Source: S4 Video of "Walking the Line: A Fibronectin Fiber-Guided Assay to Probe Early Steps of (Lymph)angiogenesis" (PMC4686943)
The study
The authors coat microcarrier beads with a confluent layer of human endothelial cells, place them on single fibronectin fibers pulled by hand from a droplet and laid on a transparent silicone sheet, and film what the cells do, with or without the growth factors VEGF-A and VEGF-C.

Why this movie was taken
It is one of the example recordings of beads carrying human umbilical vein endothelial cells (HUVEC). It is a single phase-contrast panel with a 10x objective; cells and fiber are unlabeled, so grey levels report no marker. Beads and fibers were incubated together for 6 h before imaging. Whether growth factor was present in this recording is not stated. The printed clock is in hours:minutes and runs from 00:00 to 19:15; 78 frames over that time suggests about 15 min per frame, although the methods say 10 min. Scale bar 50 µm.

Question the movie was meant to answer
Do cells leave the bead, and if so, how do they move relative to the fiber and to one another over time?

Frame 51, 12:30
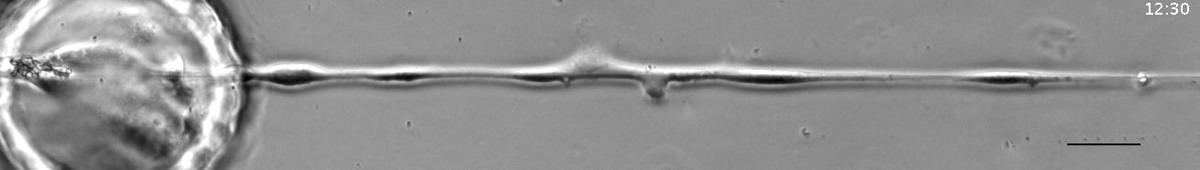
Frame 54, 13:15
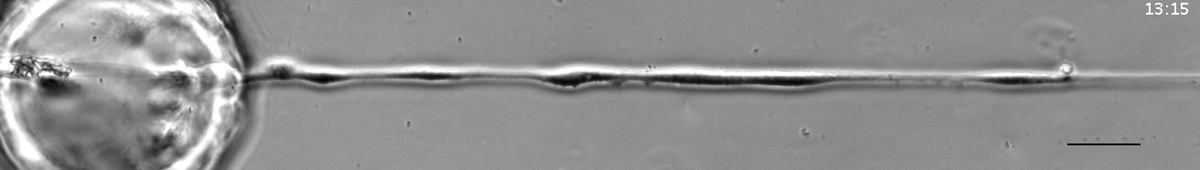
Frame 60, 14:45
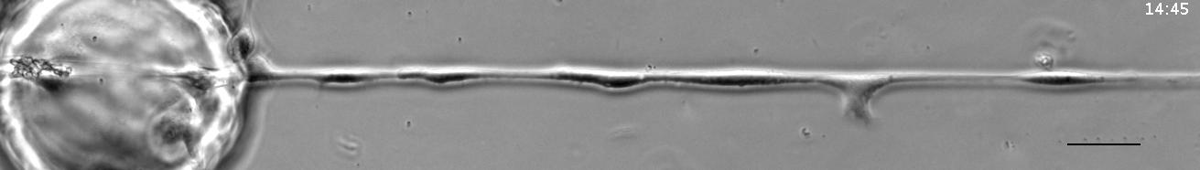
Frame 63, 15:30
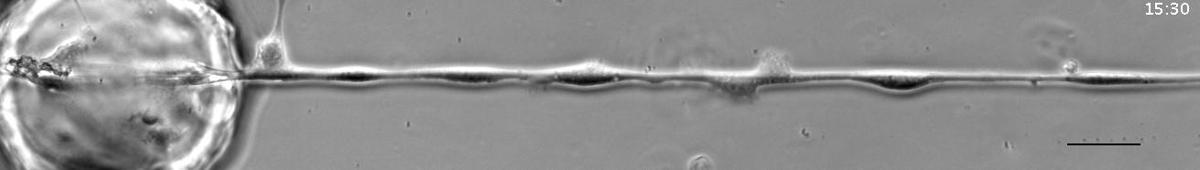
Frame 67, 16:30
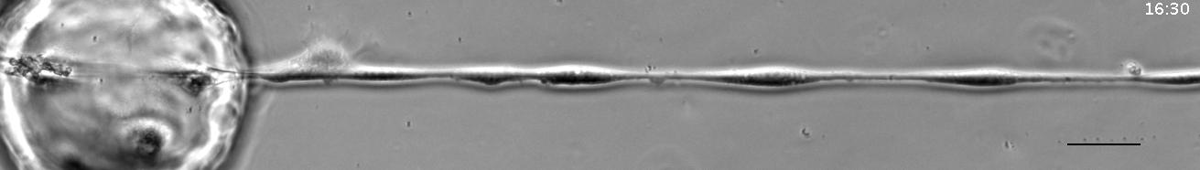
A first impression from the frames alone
The leader appears to pick up a particle from the fiber, carry it rearward over its body, then tow it forward. Seen: a particle lands on the outer fiber at about 02:00–02:30 and stays put for nearly 10 h. As the leader's front process arrives, it moves toward the bead: about 620 µm from the bead edge at 12:00, 610 at 12:30, 580 at 13:00, 560 at 13:15 and 545 at 14:15. The leader's body hardly moves or creeps outward meanwhile, so the particle passes from ahead of the body to over or behind it. From 14:45 it reverses and follows the advancing leader outward, reaching about 605 µm at 16:30 and 625 at 17:15, then nearly stops once the leader has gone out of view. The fastest rearward step is roughly 1 µm/min. Known: particles bound to the surface of a crawling cell can be swept rearward by retrograde actin flow and then ride with the body or tail. Inference: an unlabelled particle may be reporting retrograde surface flow in a single endothelial cell on a one-dimensional track, with capture, transport and later release. The notes treated it as debris.

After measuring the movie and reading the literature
A crawling vessel cell drags debris backward once
In one case, a speck of debris that had sat still on a protein fiber for almost ten hours moved backward when a crawling blood-vessel cell reached it, passed to the cell's rear, and then followed the cell forward; what moved it was not tested.

What could not be tested comes first: at 15 minutes per frame and without labels, these files cannot show whether surface flow or a retracting protrusion moved the particle. The long rearward trip did not repeat in either of the two comparable encounters in other movies.

The movement itself is real. A small round particle, probably debris, lands on the outer fibronectin fiber at about 02:30 and stays for some 9.5 hours; none of 37 steps exceeds 2.1 µm. At frames 47-48 the front of the leading endothelial cell is within about 25-30 µm, and signal beyond the particle rises from frame 50, the frame in which the particle first moves. By 14:15 it has gone 78 µm toward the bead while the cell body advanced about 25 µm. Relative to the cell, it passes from 107 µm ahead of the body to 40-48 µm behind it, then follows the tail outward for 85 µm. The first reader was right except for top speed, which is 2.3 rather than about 1 µm per minute.

Stage drift is below one pixel, and a fixed speck farther out stays put, so the fiber was not reeled in. A smaller speck shifts about 10 µm rearward when the same front arrives. This front therefore moved two of two loose objects rearward, by very different amounts.

Several results count against smooth retrograde flow. One interval holds 43% of the path. The particle changes side of the fiber several times. In S8 a touched particle is drawn outward, although it falls back from front to cell body. In S5 a dot moves only 6 µm as a cell passes. A final 16 µm rearward move near the second cell is doubtful, because another object drifts the same way then. Identity across the 34 µm jump is inferred. The fastest step resembles both bead speeds on fibroblasts and ordinary cell steps in S6 Fig, so speed does not decide.

The paper does not discuss this in the passages read, nor in Figs 3, 6, 8, 9 or S6 Fig. Rearward movement of surface-bound objects is long known, and amoebae carry particles. What remains is one example in a vessel cell on a single fiber: capture by the cell is likely, the driver is open.

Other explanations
1. Retracting protrusion or tether pulls the particle, about 45% as main driver of the early jumps. For: 34 and 19 µm steps, side changes. Against: slower continued passage over the body in frames 54-58. Not separable at 15 min per frame.
2. Detachment and replacement by other debris, or passive drift during frames 49-54, about 12%. For: a 34 µm jump, changing look, other debris in the field (frames 61, 73-78). Against: one particle present beside the fiber in every frame, and cell-linked motion afterwards. Identity is inferred.
3. Drift for the final 16 µm rearward move in frames 74-78, about 50%: a second object moves the same way at that time.
4. Fiber strain or slip, under 5%: speck at x 1191 fixed.
5. Stage drift or z-plane choice, under 2%: drift below 1 px; best-plane selection may change appearance only.
6. Pushing by the front: wrong direction for the rearward phase; possible for S8.

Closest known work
Nearest opened: PMC5299216 (passages): beads placed on the front edge of fibroblasts are carried toward the nucleus at the speed of actin, mainly by actin turnover; its introduction says surface-bound objects moving rearward were known earlier. Same: front-bound object goes rearward. Differs: coated trapped beads, seconds, flat glass, fibroblasts, mechanism tested.
PMC6364505 (passages): crawling Dictyostelium pick up and carry particles. Differs: amoeba, flat surface.
PMC9982589 (passages): actin retrograde flow and coiling protrusions on single fibers; passages found show no surface cargo.
Search snippets only, not opened: PMC2518865 (papillomavirus moving rearward on protrusions), PMC10497540 (protrusions coil around fibers).
Left as new: one unplanned example in an endothelial leader on a single fibronectin fiber, with later towing. No new mechanism.

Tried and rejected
Hand-over to the following cell: dropped, because a second object drifted the same way at the same time. Automatic peak tracking jumped to the cell edge in frames 58-63 and 68-72 and was replaced by guided centroids. Automatic dot tracking failed after frame 44; crops and kymograph used. The first front detector was masked near the particle; a z-score test replaced it. The S5 body proxy was noisy and unused. S1: a fiber dot shifts about 5 px as a cell arrives, then ambiguous. S8 frame 7 looks like a copy of frame 1 and was skipped.

